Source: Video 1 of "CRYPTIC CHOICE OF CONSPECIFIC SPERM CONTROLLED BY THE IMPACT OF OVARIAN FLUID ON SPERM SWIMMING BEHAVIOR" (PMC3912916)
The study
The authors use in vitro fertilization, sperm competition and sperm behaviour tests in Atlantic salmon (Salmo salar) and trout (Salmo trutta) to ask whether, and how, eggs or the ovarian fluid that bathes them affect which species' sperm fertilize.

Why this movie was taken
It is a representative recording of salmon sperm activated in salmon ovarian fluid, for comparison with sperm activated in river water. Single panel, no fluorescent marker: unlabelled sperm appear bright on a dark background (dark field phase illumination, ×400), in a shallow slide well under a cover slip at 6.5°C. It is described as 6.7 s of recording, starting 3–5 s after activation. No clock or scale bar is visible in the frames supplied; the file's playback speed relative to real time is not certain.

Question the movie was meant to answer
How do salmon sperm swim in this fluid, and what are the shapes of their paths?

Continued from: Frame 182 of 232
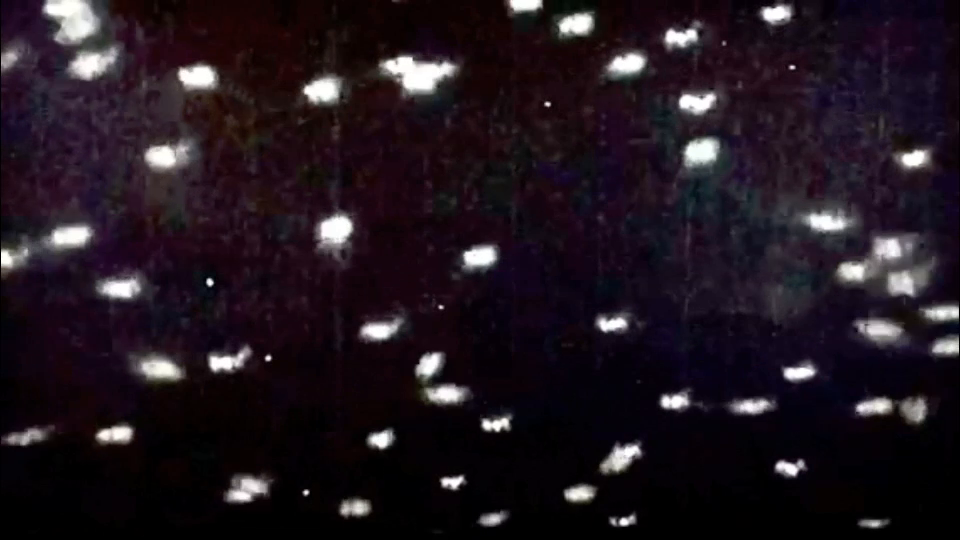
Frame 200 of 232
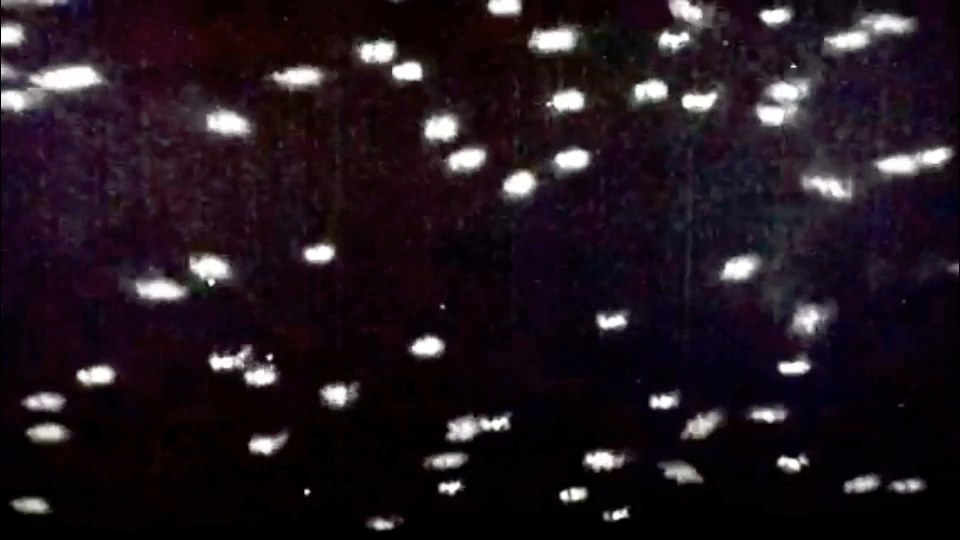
Two salmon sperm now complete loops. The left-edge circler, if it is the same cell, finishes a second counterclockwise lap. At upper centre-left, the sperm that was starting down turns on to rightward and slightly upward, another 100° counterclockwise, and crosses its own earlier path, though it overlapped another cell on the way so identity is not certain. Near the left edge a further sperm climbs, passes vertical and levels off leftward, at least 80° in the same sense before overlap blurs its end.

That overlap is the first meeting that may have held a cell. A fast climber meets the descending looper, and as they part one sperm hardly moves for about seven frames, roughly a quarter of a second, before it darts off leftward. Transient adhesion could do this; so could a cell briefly swimming toward or away from the viewer.

A sperm crossing from below centre toward the left bends only about 15–20° clockwise while covering some 40% more distance than the left-edge climber. Faster cells thus trace wider arcs, in either sense, but speed alone does not set curvature: two slower neighbours near the centre climb almost straight.

A descending sperm passes the motionless cell at left without being held. Most swimmers stay active, although one at centre-left only creeps.

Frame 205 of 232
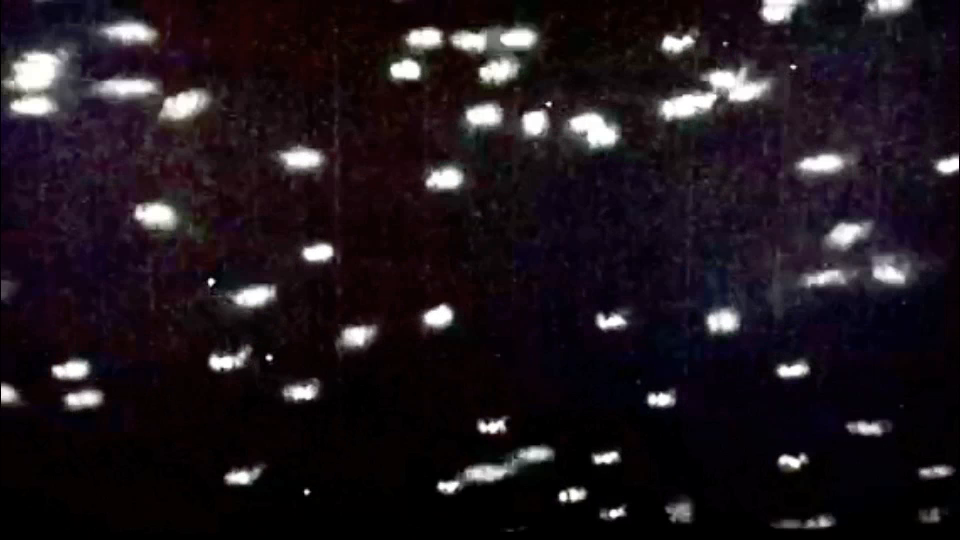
Salmon sperm turn in both senses over this short interval. Right of centre, one bends counterclockwise, swinging about 35° from a leftward descent to straight down over roughly two head-lengths. Another at upper centre turns similarly, from a rightward climb to vertical. At right, however, a descending sperm steepens clockwise by roughly 25–30°, and a climber left of centre veers clockwise by about 20°, so clockwise turning is not confined to any one speed. Differences in flagellar beat asymmetry, probably calcium-tuned, or in roll near the glass remain plausible.

The fastest clear swimmer enters from the right edge and runs leftward almost straight for about three head-lengths, so the link between speed and straightness still has some support. It meets the clockwise descender and a climber, and all three separate promptly, again arguing against lasting adhesion. At lower centre a chain of overlapping images remains unresolved. Swimming continues, with no sign of population-wide ATP exhaustion.

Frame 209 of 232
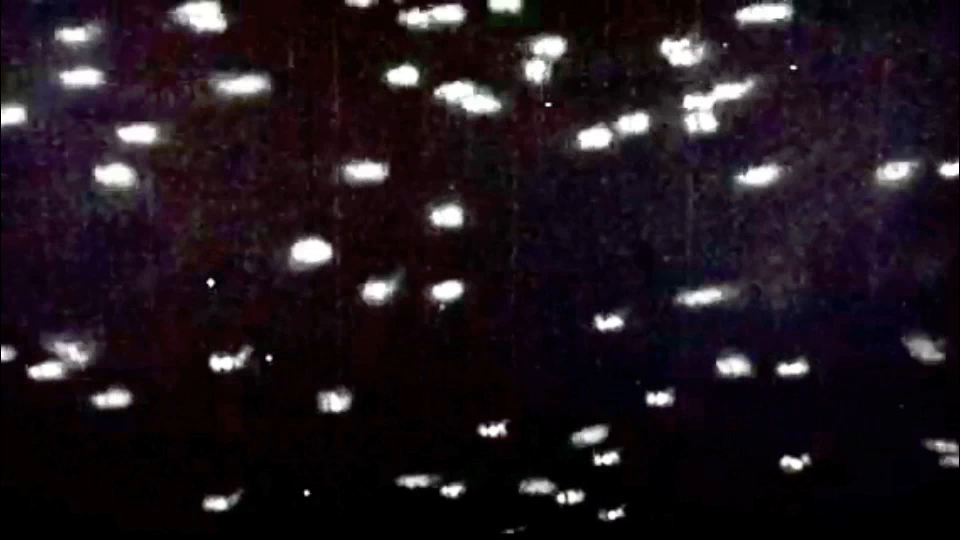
Individual salmon sperm change their curvature as they swim, so a turning sense seen in one short stretch need not be lasting. The descender at right that had steepened clockwise now drifts back rightward, a mild counterclockwise bend, while the sperm at upper centre that turned to vertical simply climbs on. Only the cell right of centre keeps its counterclockwise turn, passing slightly beyond straight down. A sharper bend appears at upper left, where a sperm descending leftward levels off clockwise by about 45° in under two head-lengths.

Beat asymmetry, probably calcium-tuned, may fluctuate within a cell; roll or changing distance from the glass could look the same. The two fastest swimmers, one rightward at upper left and one leftward at right, run nearly straight for about three head-lengths, again pairing speed with weak curvature.

The lower-centre chain resolves into leftward, rightward and climbing swimmers, leaving its motionless member unmoved, so it was transient overlap or brief contact. Motility remains vigorous.

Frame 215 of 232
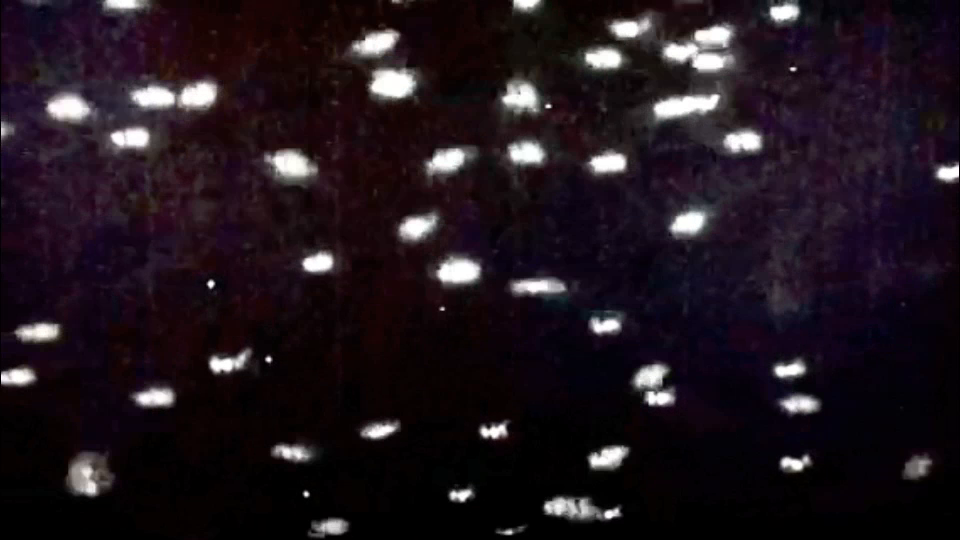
Fast salmon sperm hold gentle curves, but speed does not guarantee them. The two fastest cells from the previous interval both bend by only about 20–25° over three or four head-lengths, in opposite senses: the one from upper left curves counterclockwise as it goes right, the other clockwise as it crosses leftward toward the centre. The picture is stretched sideways by about a quarter, which flatters such horizontal swimmers.

Allowing for that, two cells that turn more are quick as well. One left of centre climbs out of an overlap and veers counterclockwise by about 40–50° in two to three head-lengths, while a descender near the right edge, about as fast as the straight runners, swings clockwise by 25° or more. Beat asymmetry, probably calcium-tuned, could set how tightly each path bends; roll or proximity to either glass surface could set its apparent sense.

The fast leftward sperm crosses a motionless cell without shifting it. Near the centre, a climber and a descender meet head-on and still overlap, so contact there remains undecided. Most sperm keep swimming.

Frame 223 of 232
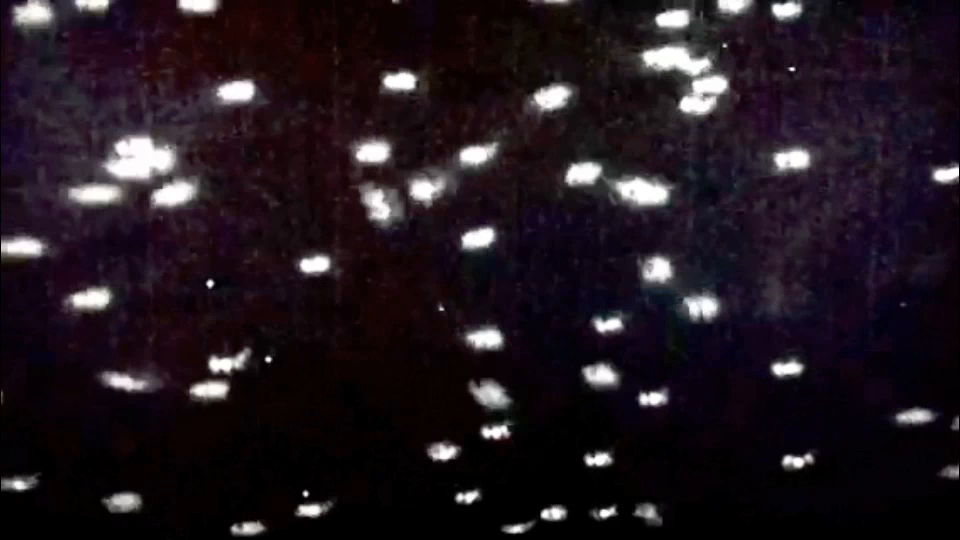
Salmon sperm again separate after meeting, which settles the earlier head-on overlap near the centre. The climber leaves slowly upward and the descender faster downward, so passing at different depths or brief contact explains their meeting better than adhesion.

Just right of there, a climbing and a descending sperm pass while both turn counterclockwise, the climber by about 30° and the descender by about 50°. Below them, a sperm leaves a motionless cell unmoved and swings about 60° counterclockwise over two to three head-lengths. The fast leftward swimmer goes the other way: if tracked correctly past the slow climber, it bends some 50° clockwise into a climb. Fast cells can therefore turn substantially, but this one needs about five head-lengths, so its path is still the wider arc. Beat asymmetry per stroke, probably calcium-tuned, could produce that range.

At upper left several sperm now converge and overlap, with no outcome yet. Motility remains vigorous.

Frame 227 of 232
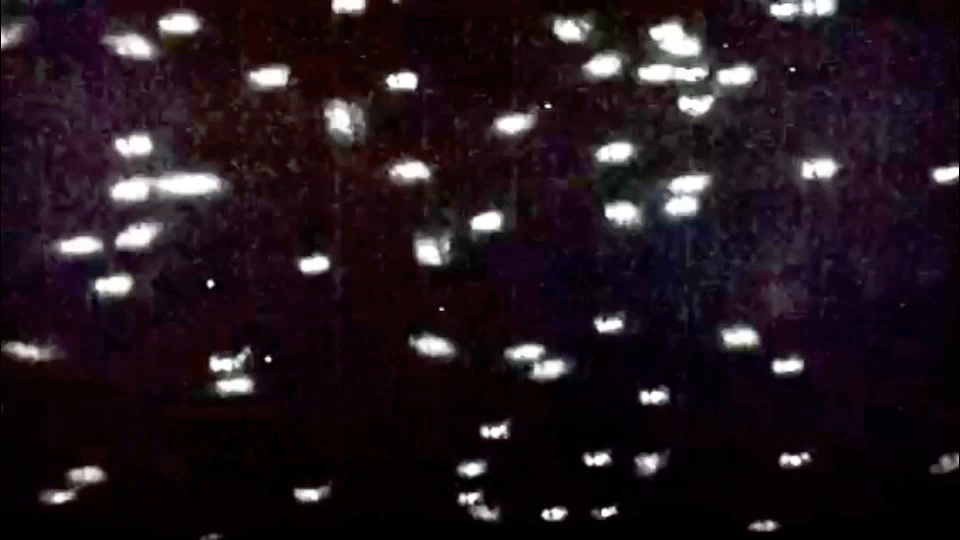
The salmon sperm that converged at upper left now separate, so brief contact or crossing at different depths again explains the meeting better than adhesion. One swims away down and to the left and another runs rightward, while the motionless member stays put. Right of centre, a streak parts into two sperm that both keep going right on slightly diverging courses, so cells can share a heading for a while without being joined.

The fast sperm from the previous interval steepens a little further clockwise, crosses a rightward swimmer and climbs on freely, which supports its wide arc. At lower right of centre, a climber also bends clockwise, by about 25–30°, passing through vertical. A sperm descending right of centre flattens counterclockwise instead. Mixed turning senses thus persist, probably reflecting differences in beat asymmetry or position near the glass.

Two sperm below the centre now meet and overlap, outcome unknown. Most cells still swim, but their typical step is about a fifth shorter than early in the recording, as falling ATP might produce.

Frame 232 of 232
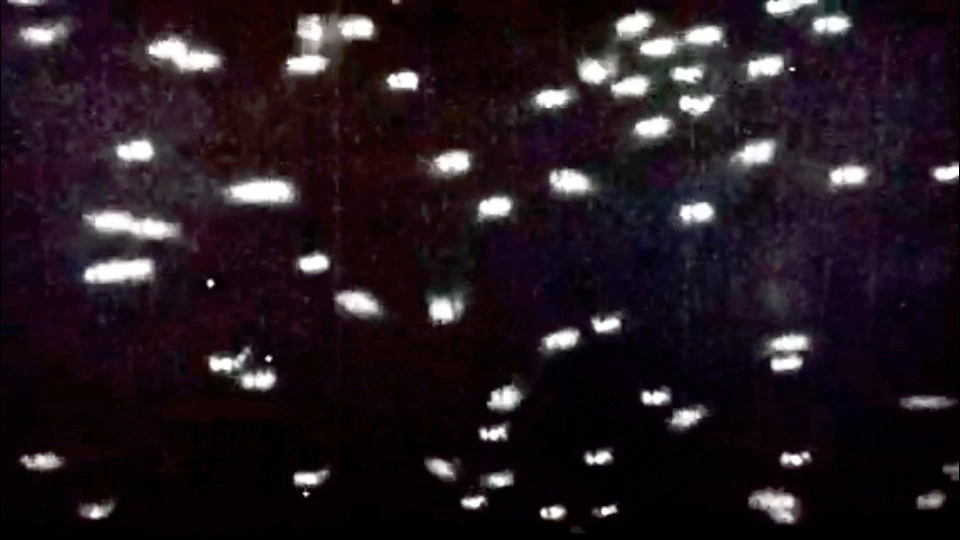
The salmon sperm finish the recording still swimming, though somewhat more slowly than they began, and the two that met below the centre come apart, one going right and slightly up, the other down and left. At upper right, a descender and a climber also cross and part, while two motionless sperm in that crowd stay put. At lower left, two sperm pass in opposite directions. Passing at different depths or brief contact therefore remains likelier than lasting adhesion, although groups at the left and lower right are still overlapped.

The climber at lower right of centre keeps bending clockwise, by another 15–20°, so one cell can hold its turning sense for a while. A fast sperm heading left and up near the centre stays nearly straight over two head-lengths.

Overall, most paths range from nearly straight to wide arcs, more often counterclockwise, and only a rare cell circles. Differing beat asymmetry, probably calcium-tuned, or position near the glass could explain this. In the companion river-water recording most swimmers instead loop in tight circles, which fits ovarian fluid straightening the paths, though these are single recordings.

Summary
In salmonids generally, falling external potassium activates sperm at release; hyperpolarization, calcium entry and cAMP signalling start the dynein-driven flagellum [PMC5955499], and limited ATP allows only brief swimming. Frames 1–63 are a title card reading "Salmon sperm activated in ovarian fluid". The recording itself fills frames 64–232, which is about 6.7 s if it plays in real time at 25 frames per second, starting 3–5 s after activation.

Most sperm swam independently, while about a dozen barely moved. Paths looked nearly straight at first, but longer tracks showed arcs by frame 108, and bending tracks were counterclockwise about three to four times as often as clockwise, throughout. A slow sperm at the left edge closed a circle by about frame 121 and probably another by about frame 188; a second cell looped across its own path between frames 155 and 198, if followed correctly. Many sperm overlapped and then separated, including the crowd of frame 148, dispersed by 161; one cell may have been held briefly around frames 189–196. Most swimmers stayed active to the end, but their typical step shortened by about a fifth. Flagella, calcium and ATP were not visible, so mechanisms remain inferences.

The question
Salmon sperm in this ovarian fluid mostly swim progressively, nearly straight or in wide arcs, with a typical curve radius of roughly eight to ten head-lengths and only rare circling. In the companion movie, titled as river water, most swimmers loop repeatedly in circles of radius under two head-lengths, at similar initial speed. This matches rainbow trout, whose sperm circle tightly in water and run straight or in arcs in ovarian fluid, with more symmetric flagellar bends [PMC8430650]. Each condition is one recording, so the difference is suggestive, not proof. The missing scale prevents absolute speeds, the picture is stretched sideways by about a quarter, crossings blur identities and depth is hidden.

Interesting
1. The turning sense is biased counterclockwise but not fixed: some cells bend clockwise or change curvature (frames 205–209). Beat asymmetry with a preferred side, or swimming near one glass surface, could explain it. I am confident of the bias, not its cause. High-speed flagellar imaging with a calcium dye, in shallow and deep wells, would test this.

2. Faster sperm bend less per distance travelled, in both senses, yet turn about as much per unit time (99 tracks; correlations about −0.3 and 0). A roughly speed-independent turning rate would make fast cells trace wider arcs. Confidence is moderate, because tracks break at crossings; automated tracking of more recordings would test it.

3. The roughly dozen sperm that barely moved did not trap swimmers, yet several crept one or two head-lengths over the recording in different directions, so "motionless" is too strong for them. They may beat feebly. The fixed points are dust in the optics and cannot serve as a flow control; tracer beads, viability and mitochondrial dyes would help.

4. Swimming slowed by about a fifth here and about a tenth in river water. Falling ATP is a likely cause, but longer recordings with ATP measurements are needed.

